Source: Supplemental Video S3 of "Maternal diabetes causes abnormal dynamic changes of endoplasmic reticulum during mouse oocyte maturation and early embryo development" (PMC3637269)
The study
The authors make female ICR mice diabetic with a single streptozotocin injection, collect oocytes and early embryos from diabetic and untreated mice, and image the endoplasmic reticulum (ER) in them live.

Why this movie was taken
It is one of a set of live recordings of oocytes collected at the germinal vesicle stage and left to mature in culture. It is unclear which group this oocyte is from: the caption says diabetic, the main text says control. Panels: top left, blue, Hoechst 33342 (DNA); top right, green, ER Tracker Green (ER); bottom left, transmitted light; bottom right, merge. Spinning disk confocal, 20x objective. The printed clock runs from 0 to about 18 h 40 min over 57 frames, about 20 min per frame, although the paper states 30 min intervals for 10–12 h. No scale bar is visible in the frames.

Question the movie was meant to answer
How is the ER distributed in the oocyte during maturation in culture, does that distribution change over time, and how does it relate to the DNA?

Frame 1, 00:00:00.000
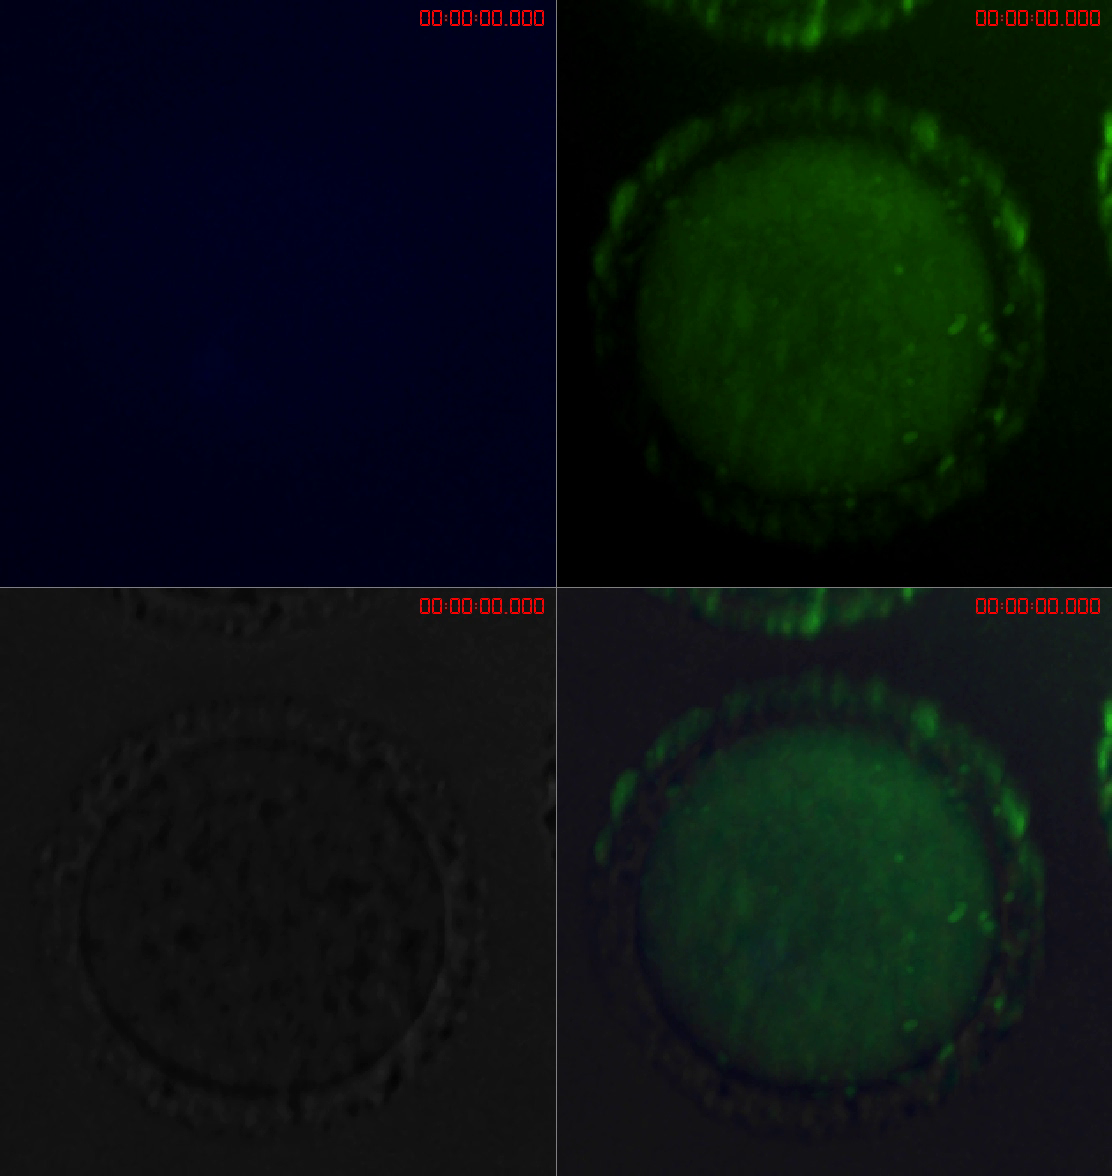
The cell is a fully grown mouse oocyte, collected in prophase I arrest, when its DNA sits inside a large nucleus, the germinal vesicle (GV). Once freed from the follicle's inhibitory signals, such an oocyte normally loses cAMP and activates CDK1. It then dissolves the nuclear envelope, builds a spindle, expels a polar body and arrests again at metaphase II. In healthy mouse oocytes studied elsewhere, the ER gathers around the forming spindle and later forms cortical clusters that help prepare the egg for the calcium oscillations of fertilization. The recording asks whether this oocyte reorganizes its ER that way, and where its DNA lies meanwhile. Its origin is unresolved, although it shares its clock readings with the study's captioned diabetic-oocyte movie, so both were probably filmed in one run.

At the start, the ER extends through the whole cytoplasm: ER Tracker is nearly even, with a few small bright spots toward one side and no ring or large cluster. The oocyte is round, with no polar body in view. An unstained gap, probably the zona pellucida, separates it from a labelled fringe, likely remnants of cumulus cells and their processes. Hoechst is just detectable as one very faint off-centre patch, and the ER outlines no clear GV around it. The nucleus may lie mostly outside this optical section or may already have broken down, so the exact meiotic stage remains open.

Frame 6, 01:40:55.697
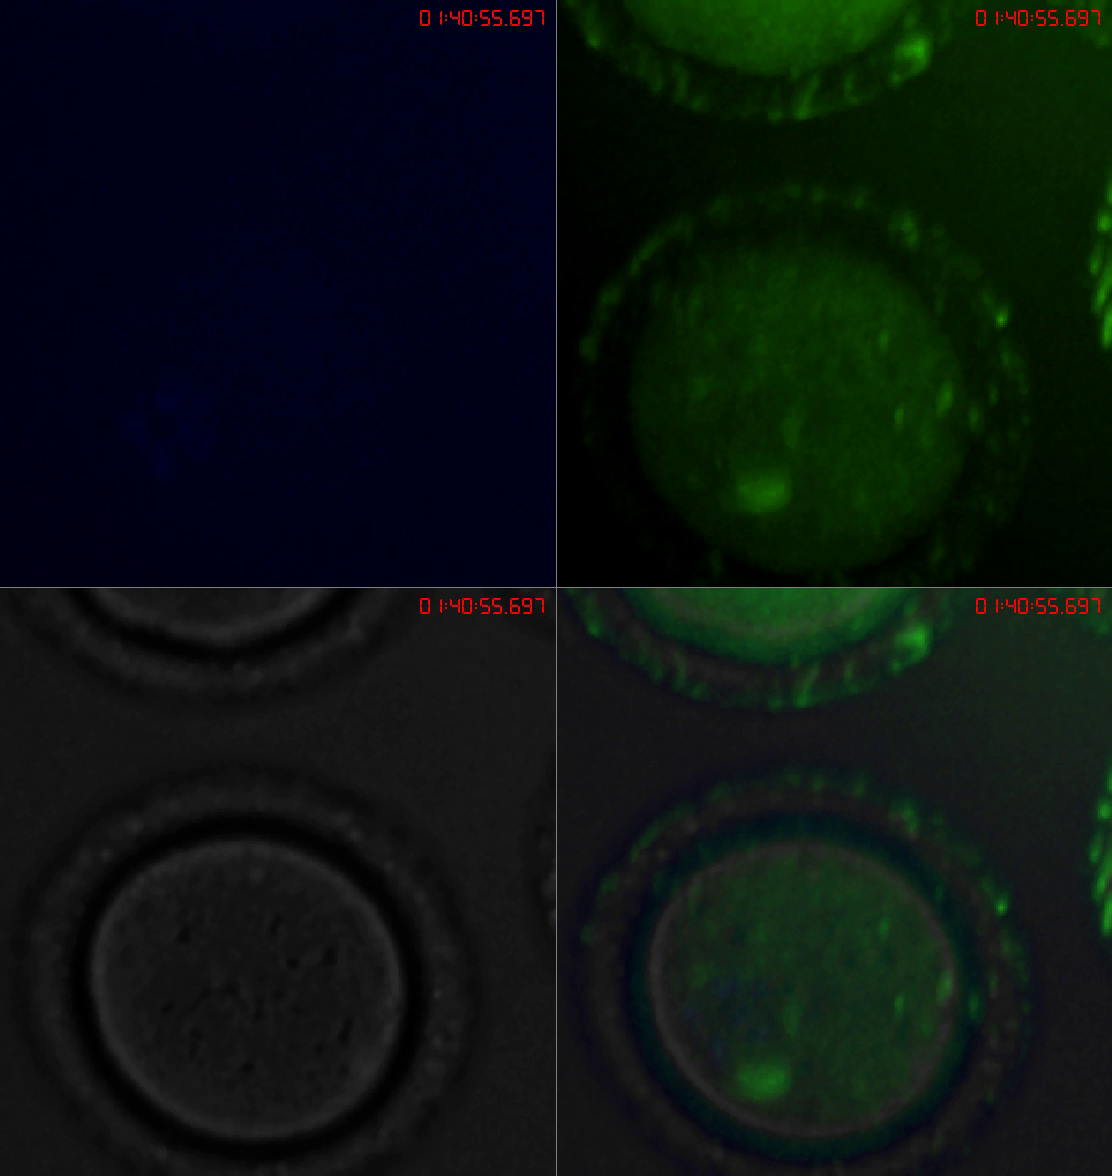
The oocyte has begun gathering ER beside its DNA, probably as it leaves prophase arrest. Hoechst marks an off-centre nuclear region, where by about 43 min the ER outlines a weak, partial rim. By 1 h, patches of ER surround that region, and one thickens into a bright mass on its cortical side. This mass then becomes more compact while the other patches fade. It persists through the focus shifts, so focus alone does not explain it.

Hoechst resolves into about five to seven clumps and, between 43 min and 1 h 40, they spread over a region nearly half again as wide, as expected for condensing chromosomes moving apart; a section drifting deeper into the nuclear region would also widen it. The early rim suggests that the GV was still present, but no sharp envelope or nucleolus is seen, so its breakdown cannot be timed. In other mouse oocytes, microtubules and dynein draw ER around the GV and then the spindle; something similar may act here. The one-sided mass is not a full ring, but it need not be abnormal: in the companion movie not captioned as diabetic, oocytes with an intact GV also hold a large ER mass against one side of the nucleus. No polar body is visible.

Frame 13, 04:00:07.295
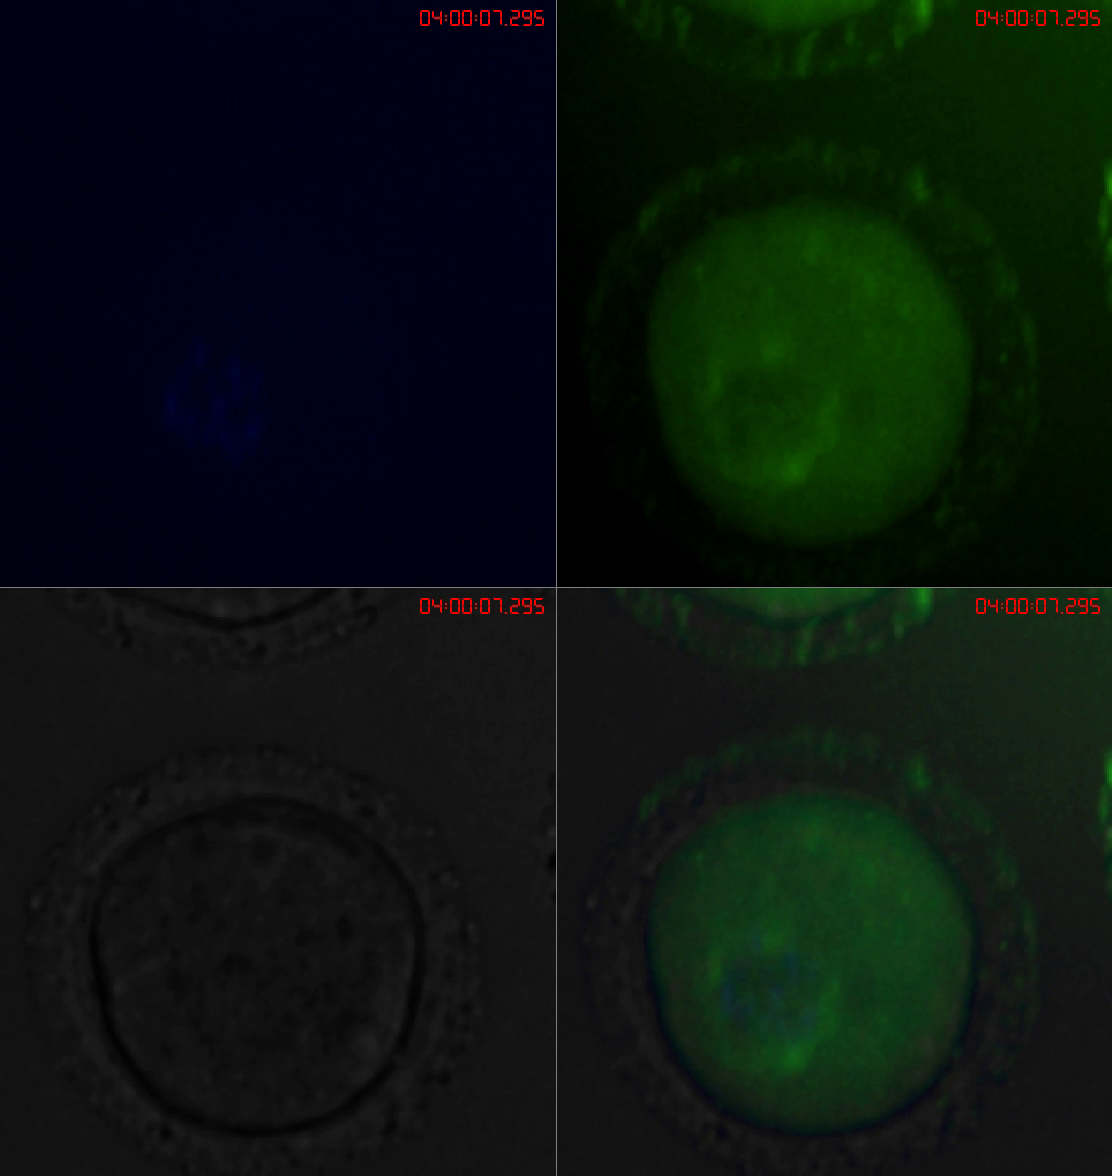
The oocyte now holds its ER as an incomplete shell around the DNA. After a focus jump just before 2 h, the section stays fairly steady while the compact mass spreads into a crescent by about 2 h 20–2 h 40. By 3 h 20–3 h 40 thinner ER extends around most of the region, still thickest on the cortical side; by 4 h this rim is patchier. The inside still carries nearly as much ER signal as the surrounding cytoplasm, falling slightly below it only at 4 h.

Hoechst resolves into ten or more separate clumps spread across the whole region by 2 h 20, and these brighten afterwards, although continued dye uptake contributes. Separate condensed chromosomes, without nuclear haze or a visible nucleolus, suggest that the nuclear envelope has probably already gone; in other cultured mouse oocytes the GV disappears after about 2 h (PMC8801006). Size alone cannot decide, because the shell spans over a third of the oocyte's diameter, large enough for a GV.

In other mouse oocytes, microtubule motors carry ER to the GV and later around the assembling spindle. The earlier mass was probably one thick part of this perinuclear ER, making abnormal aggregation less likely. The DNA remains off-centre, with no polar body visible.

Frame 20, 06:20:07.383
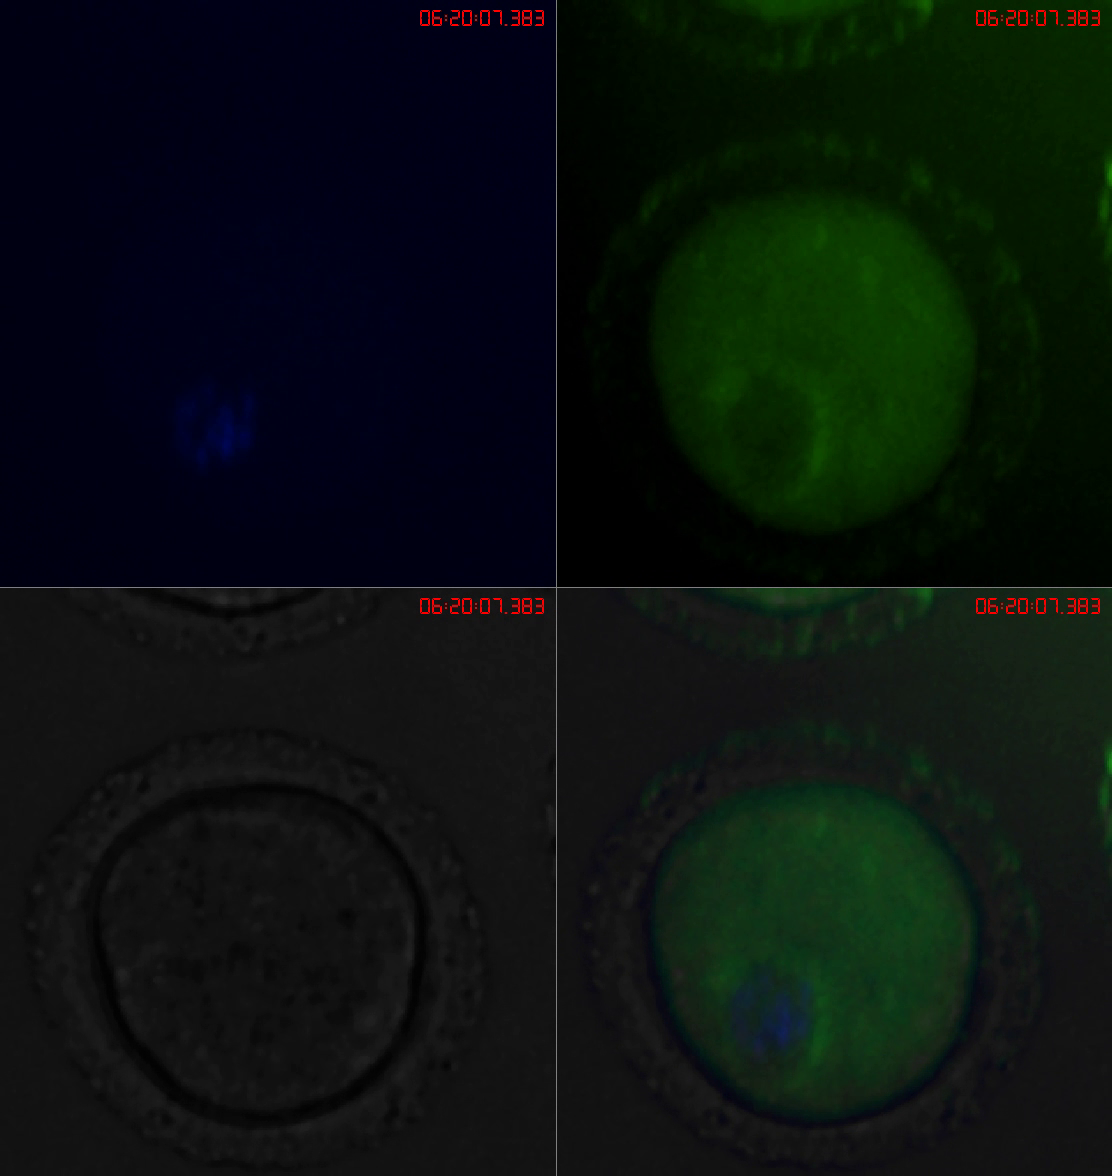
The oocyte is clearing ER from around its chromosomes, probably as its first meiotic spindle assembles, and moving the whole assembly toward the nearest cortex. ER signal inside the shell falls from just under the cytoplasmic level at 4 h to about 60% of it by 6 h 20, while the rim stays bright. The ER-poor region narrows from about a third of the oocyte's diameter and begins to lengthen, and the chromosome cluster tightens from about a third to just over a quarter. The chromosomes still lie in several clumps, as in prometaphase, rather than a clear metaphase plate; an intact GV is now very unlikely.

Most of the approach to the cortex occurs after about 5 h 40, when the chromosomes shift by roughly 7% of the oocyte's diameter, and the ER boundary travels with them. The thick cortical-side ER thins, leaving the clearest crescent on the side facing the cell interior by 6 h. In other mouse oocytes, formin-2 at the spindle periphery builds actin on a layer of probably ER-derived vesicles, and this actin starts spindle migration (PMC6959240), while dynein and microtubules hold ER around the spindle; the same probably applies here, but neither cytoskeleton is labelled. Focus change or rotation could contribute. No polar body is visible.

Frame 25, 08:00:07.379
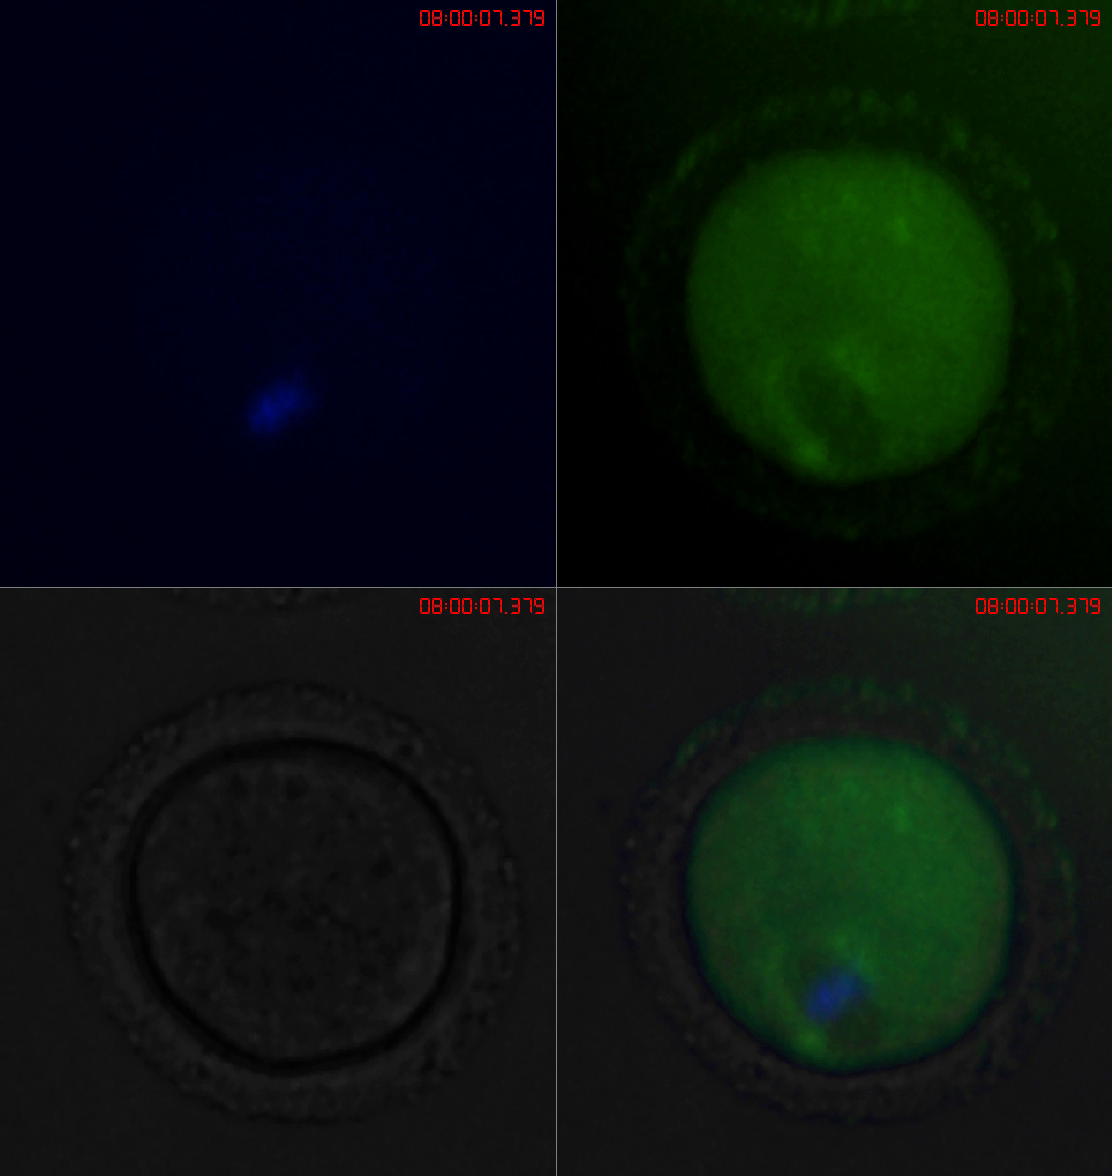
The oocyte has brought its chromosomes into what is probably a metaphase I plate, on a spindle pointing one end at the cortex. The Hoechst-stained clumps merge into a compact bar by about 7 h to 7 h 20, while the ER-poor region lengthens into an oval crossed by the bar near its middle. That geometry supports a bipolar spindle, which excludes ER from its interior, although tubulin is unlabelled. Alignment is not complete at once: at 7 h 40 one small Hoechst-stained body stands off the plate on its inner side, perhaps a chromosome pair still attaching, and by 8 h it has merged with the plate's end. Between 7 h 20 and 8 h, bar and oval tilt together, suggesting that the spindle turns as a unit; a change in viewing plane could contribute.

ER still lines the sides and inner end of the spindle but stays thin at its cortical end. From 7 h 20, a small ER patch brightens beside that end, perhaps as ER is pushed aside or drawn toward the spindle pole. In other mouse oocytes, chromosomes stay aligned until kinetochore attachments satisfy the checkpoint and APC/C triggers anaphase. Neither chromosome separation nor a polar body is visible yet.

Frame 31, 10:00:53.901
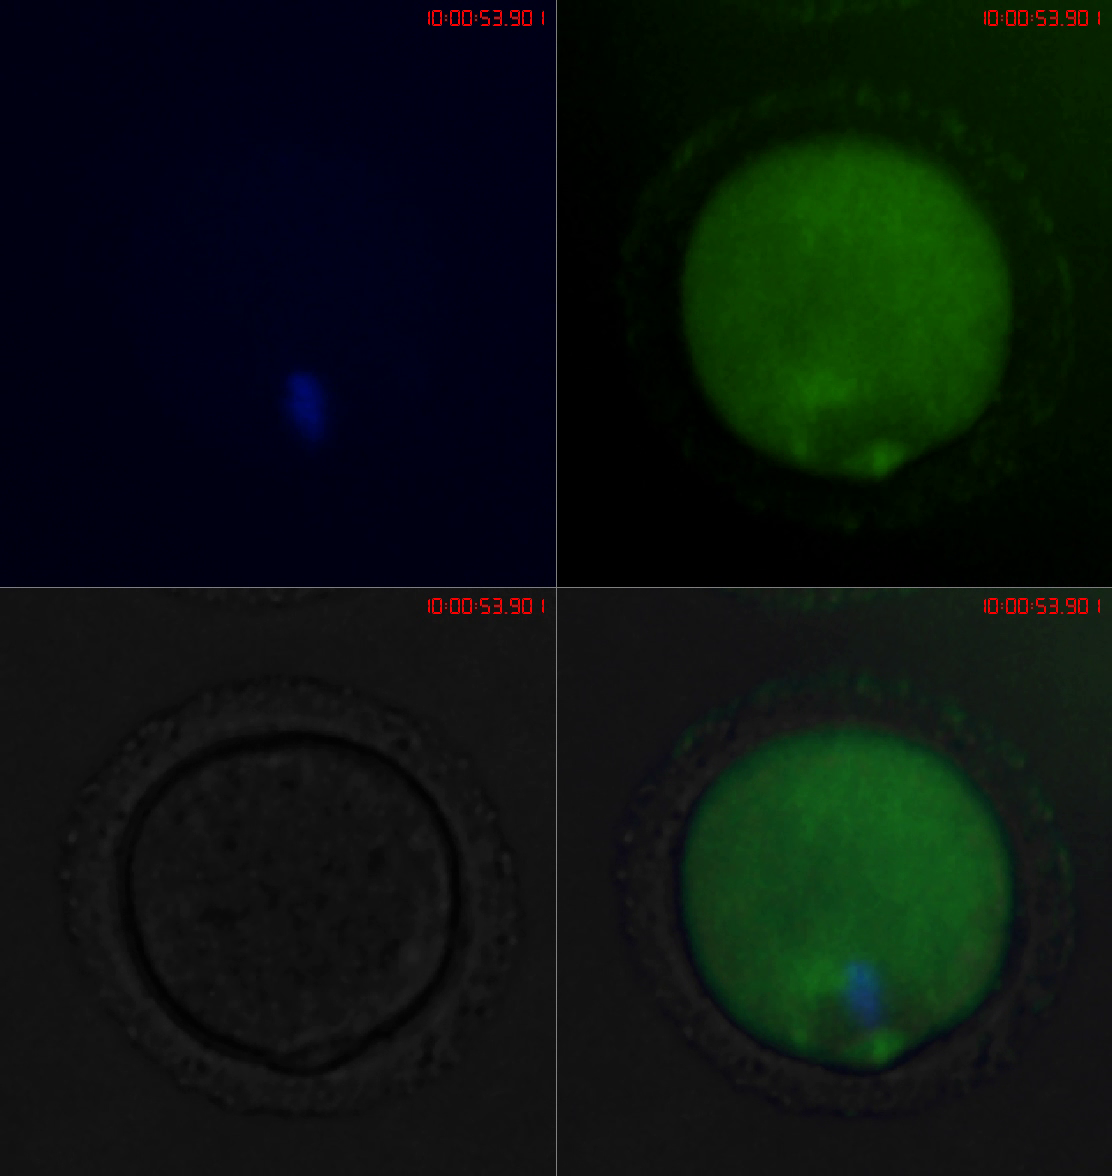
The oocyte has turned its metaphase I spindle to lie nearly parallel to the cortex, still with no anaphase visible. Between about 8 h 20 and 9 h, the chromosome plate swings by about 50°, until it stands nearly perpendicular to the nearest cortex, and the ER-poor oval turns with it, while a distant ER spot barely moves, so rotation of the whole oocyte is unlikely. By 9 h 40, ER lines both ends of the spindle.

The bright cortical ER patch follows the edge of the plate nearest the cortex, so my suggestion that it was drawn to a spindle pole now looks wrong. In other mouse oocytes, Ran-GTP around chromosomes remodels nearby cortical actin; similar signalling could help hold ER here. By 9 h 40 the cortex flattens beside this patch and forms a small point over it, and both persist at 10 h. With the chromosomes still in one bar, this may be early contraction before polar body extrusion, or the cortex bending over the spindle. The ER shell also becomes less distinct by 10 h, possibly through refocusing. There is no polar body.

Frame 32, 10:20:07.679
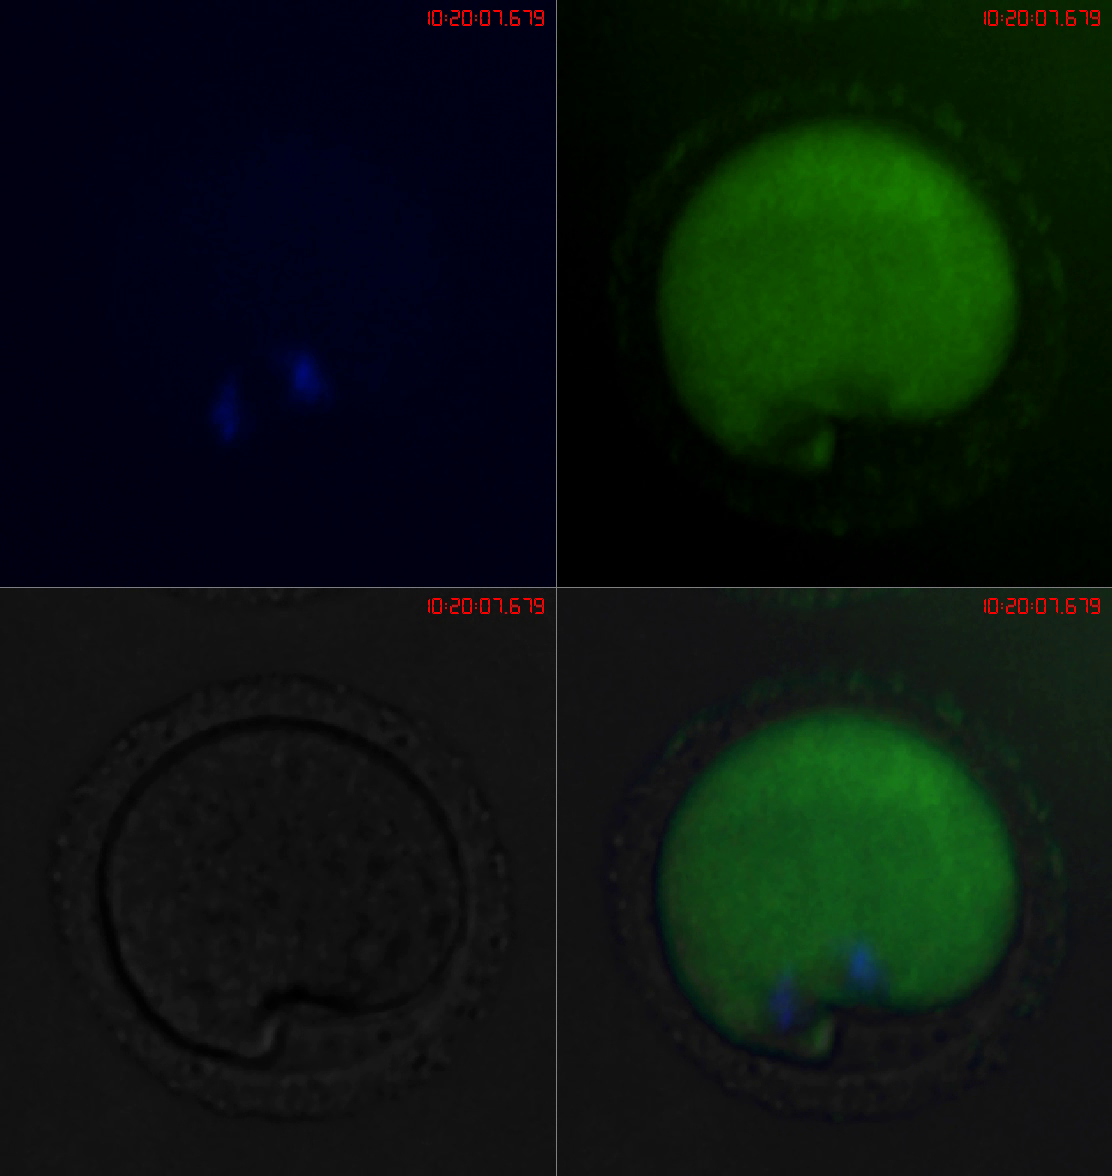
The oocyte has entered anaphase I: it has split its chromosomes and begun to cleave on one side. Within this 20 min interval the single Hoechst-stained bar becomes two separate masses, and the cortex folds inward beside the gap between them, leaving a wider space under the zona. This supports reading the flattened, pointed cortex at 10 h as early contraction. The masses separated roughly along the earlier spindle axis.

In other mouse oocytes, APC/C activates separase to release homologous chromosomes, while RhoA-driven actomyosin builds the furrow. With the spindle near-parallel to the cortex, only the near side may receive a strong furrowing signal, probably explaining the one-sided cut. The small lobe holding one chromosome mass is the likely future polar body, but it remains broadly joined to the oocyte.

The cortical ER patch now sits at that lobe's tip, beside the furrow, probably carried there with the cortex. ER stays sparse around the chromosomes, and its bright lining at the spindle ends is no longer distinct, although refocusing could contribute.

